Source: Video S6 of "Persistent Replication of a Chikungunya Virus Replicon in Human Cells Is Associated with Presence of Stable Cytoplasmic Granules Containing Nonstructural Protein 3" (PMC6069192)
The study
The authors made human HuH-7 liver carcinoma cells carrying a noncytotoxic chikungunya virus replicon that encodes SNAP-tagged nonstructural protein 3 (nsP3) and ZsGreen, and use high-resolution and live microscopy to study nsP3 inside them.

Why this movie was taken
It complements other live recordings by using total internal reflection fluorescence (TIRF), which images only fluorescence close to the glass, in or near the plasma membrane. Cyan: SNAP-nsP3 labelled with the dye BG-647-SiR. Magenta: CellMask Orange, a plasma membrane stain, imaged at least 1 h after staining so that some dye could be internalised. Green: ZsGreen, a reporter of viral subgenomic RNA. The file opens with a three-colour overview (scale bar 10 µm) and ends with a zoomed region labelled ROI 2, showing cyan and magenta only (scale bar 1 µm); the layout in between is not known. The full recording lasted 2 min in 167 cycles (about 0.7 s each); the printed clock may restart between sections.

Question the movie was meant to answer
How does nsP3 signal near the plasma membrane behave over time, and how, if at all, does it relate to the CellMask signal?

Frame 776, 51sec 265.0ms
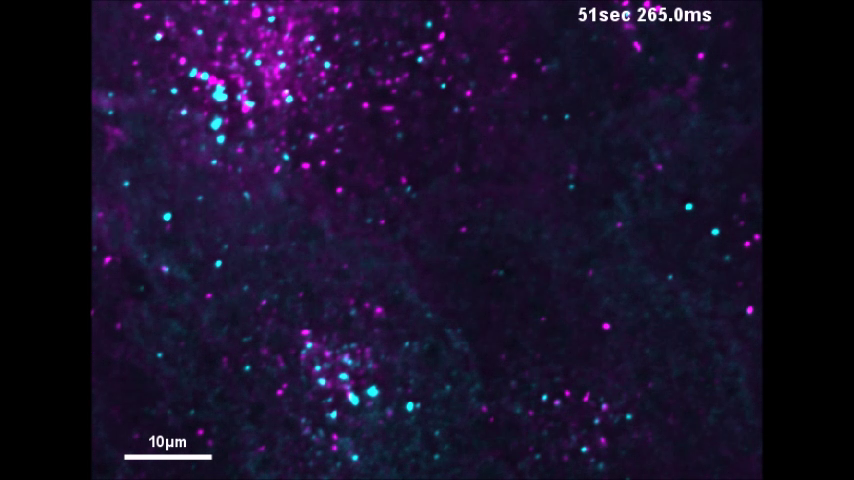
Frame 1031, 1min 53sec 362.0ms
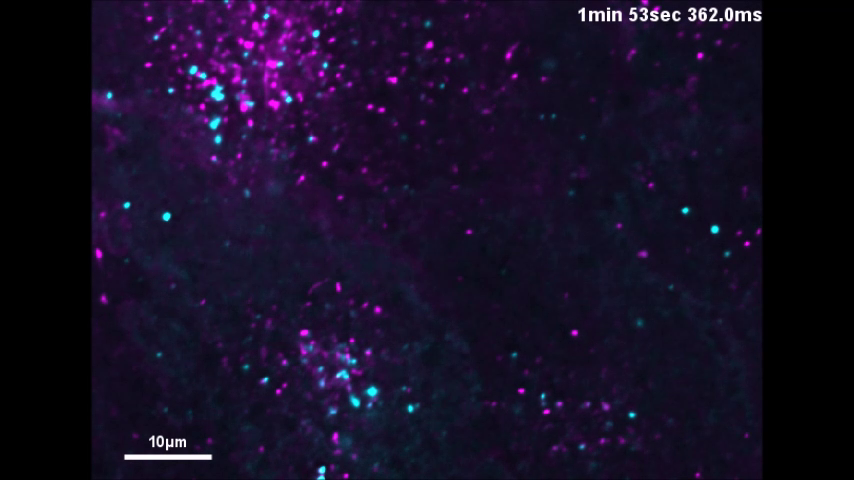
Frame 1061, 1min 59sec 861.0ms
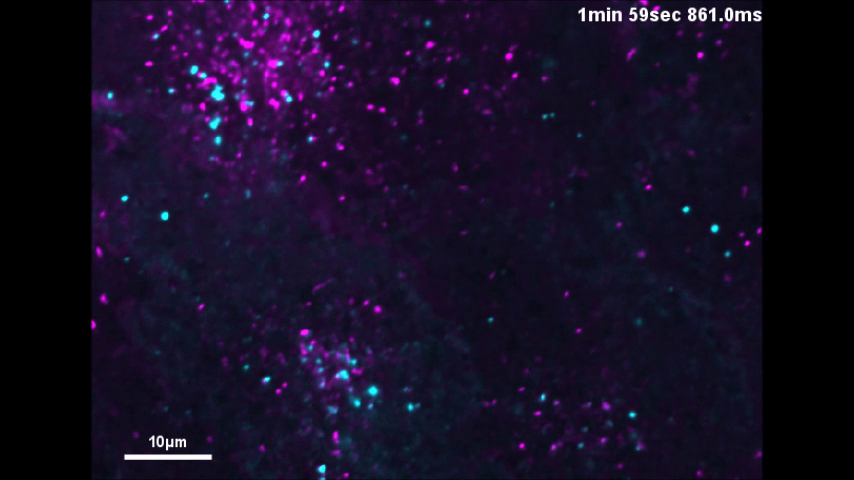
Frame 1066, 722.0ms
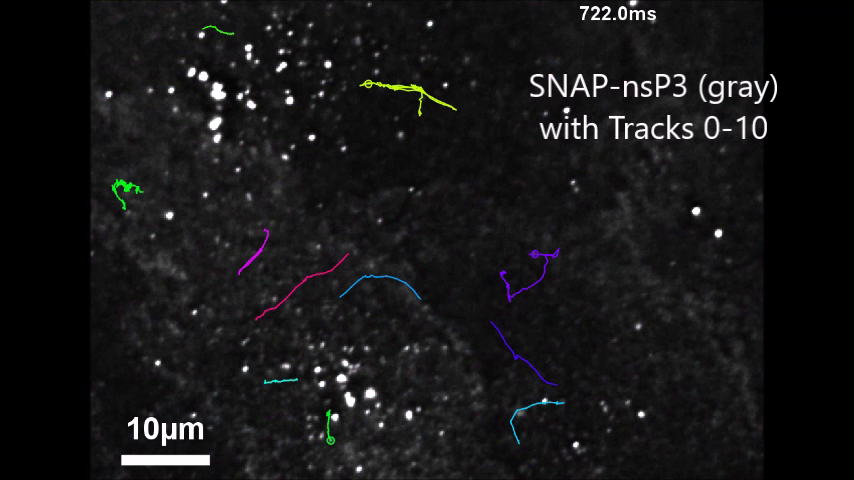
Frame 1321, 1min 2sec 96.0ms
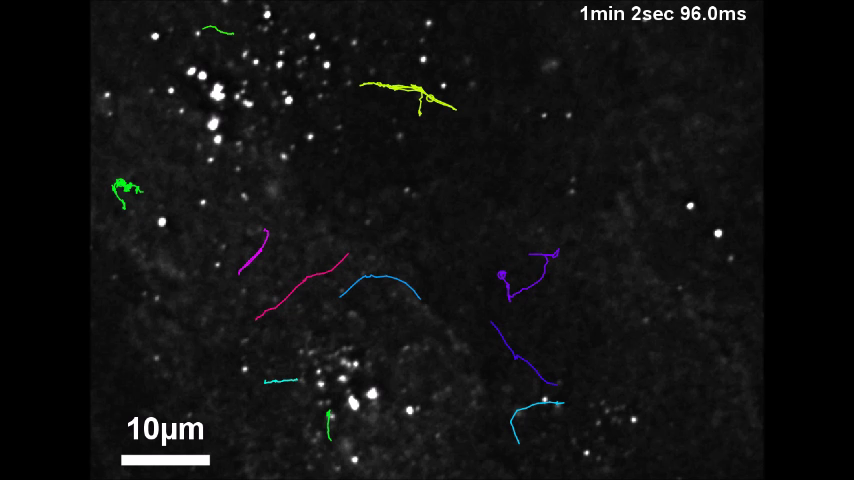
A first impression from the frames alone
A small nsP3 punctum runs to a larger nsP3 punctum and stays beside it, a possible docking or coalescence event. At the start, the tracked small punctum lies a few micrometres from a larger punctum. By about 7 s it is within roughly a micrometre, and at about 21 s it is still there. By about 34 s no separate position ring is shown. In the two-colour view a separate small spot approaches at about 3.6 s, and the larger punctum looks bigger or elongated at about 13-27 s. The notes treat confined large puncta and mobile small ones as separate populations; this event could link them. Inference: motor-delivered small nsP3 assemblies may feed large granules. Overlap in projection, or a tracker losing a crowded spot, could look the same.

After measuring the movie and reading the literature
Small viral spot parks beside granule, merger unseen
In one recording a small moving spot of a chikungunya virus protein runs up to a larger one and stays about 1 µm from it for some 20 seconds as a separate spot before fading, so merging is not shown, although a later merger cannot be excluded.

What cannot be tested comes first. The larger punctum is clipped, so fluorescence before and after contact cannot be summed; there is no height information; and my search for chance encounters missed the known event, so I have no rate or baseline. This is one event in one recording.

Chikungunya nsP3 sits in large, mostly still granules and in small moving spots. The first reader saw a small spot run to a larger one and suggested docking or coalescence. The approach is real. The small spot starts about 2.7 µm away, reaches 0.7 µm at 5.3 s, slides past, dims, and from 9 to 28 s is a separate peak at 0.7-1.1 µm (corrected to the 86 px scale bar).

The merger is not shown. The ring is missing at 34 s because the track ended by 24.5 s (24 s in Table 2), while the spot remains visible to about 29 s and regains its arrival brightness at 27 s. Some measurements point the other way: the larger punctum brightened while the small one was dimmer, the median of other puncta did not change, and after 29 s the small spot is not followed with certainty. But the brightening began at 3.4 s, with the small spot still 1.4 µm away, three other puncta rose 1.5-2.7 fold, and the larger one later dimmed. A second small spot arriving at 31-33 s confuses the later shape.

Among five meetings examined, three are clearly unmerged and two unresolved. In S2 a runner stays 0.8-1.1 µm from a still granule for about 6 s, then moves off. In S4 a touching pair parts. In S5, track 8 ends as an unresolved bump and track 10 beside a pair; these could be mergers. The authors chose these tracks.

I read the event as a pause or close passage without a visible merger; its cause is untested, and later or partial transfer remains possible. The paper draws and tabulates this run as Track 9 without, in the passages read, mentioning the meeting. Its reported lack of FRAP exchange fits separateness; its finding that new nsP3 accumulates in granules does not settle the route. Fusion of vesicles into nsP3-bearing vacuoles is published for Sindbis, and growth into large clusters over hours for a SNAP-nsP3 replicon. The finding is mostly ordinary.

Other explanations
1. Coalescence or feeding. For: larger punctum brightens and elongates; small spot dimmer meanwhile; both S5 meetings end unresolved. Against: brightening starts before contact; fitted rise of about 80 exceeds the small spot's 52-59; the small spot brightens again at 26-27 s while separate; larger punctum later dims. Full merger before 28 s 0.03; partial transfer or a merger after 29 s about 0.15.
2. Specific docking without merging. For: 20 s at a nearly fixed offset; S2 pause. Against: no tether marker, few author-chosen events, no chance baseline. About 0.2.
3. Overlap in projection at different heights, or chance stopping in a crowded cluster. For: no z, TIRF intensities fluctuate, cluster is crowded. Against: TIRF limits depth and 20 s is long for a mere pass. About 0.35; part of the best explanation.
4. Tracker stopping. Shown as the reason for the missing ring; it does not explain the approach.
5. Larger punctum looks bigger through height change or clipping. Others change 1.5-2.7 fold and pixels clip. About 0.65, weakened because the median punctum did not change.

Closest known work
Nearest: PMC6069192 (source, opened in part): the same run, plotted and tabulated as Track 9. Left as new: only the note that in this one run the spot stays beside a larger granule unmerged for about 20 s.
PMC5515888 (opened, passages; same group): small granules and rods give way to large clusters over hours, old and new nsP3 mix; no single encounter followed in the passages read.
PMC5312085 (opened, passages; Sindbis): endocytic glycoprotein-containing vesicles travel to large nsP3-bearing vacuoles and fuse to form larger stationary ones; different virus with structural proteins, incoming vesicle not described as nsP3-positive; a published fusion that goes against assuming non-fusion in general.
PMC8399458 (opened, passages; review): spherule-containing vesicles fuse with late endosomes and mature into large vacuoles.
Spuul et al. 2010 (Semliki Forest virus): known only through citations; not found or opened.

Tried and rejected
Flux conservation: clipped-pixel fits and apertures, rejected because the larger punctum is saturated. First two-spot fit locked onto the neighbouring granule; refitted with that corner masked. At 0.5-2.4 and 7.2 s the second component is misplaced, so positions there come from images. Census of small runners meeting large puncta: 464 tracks, 26 mobile; it returned one runner, near two granules, and missed the known event because that track broke on contact, so it gives neither a rate nor a null; some text and scale-bar marks remained among its 'large' objects. CellMask in the small spot: red 55-72 against local median 34-37 and 90th percentile 60-62, but the clipped larger punctum reads 50-64 and compression edges are present, so no claim either way.

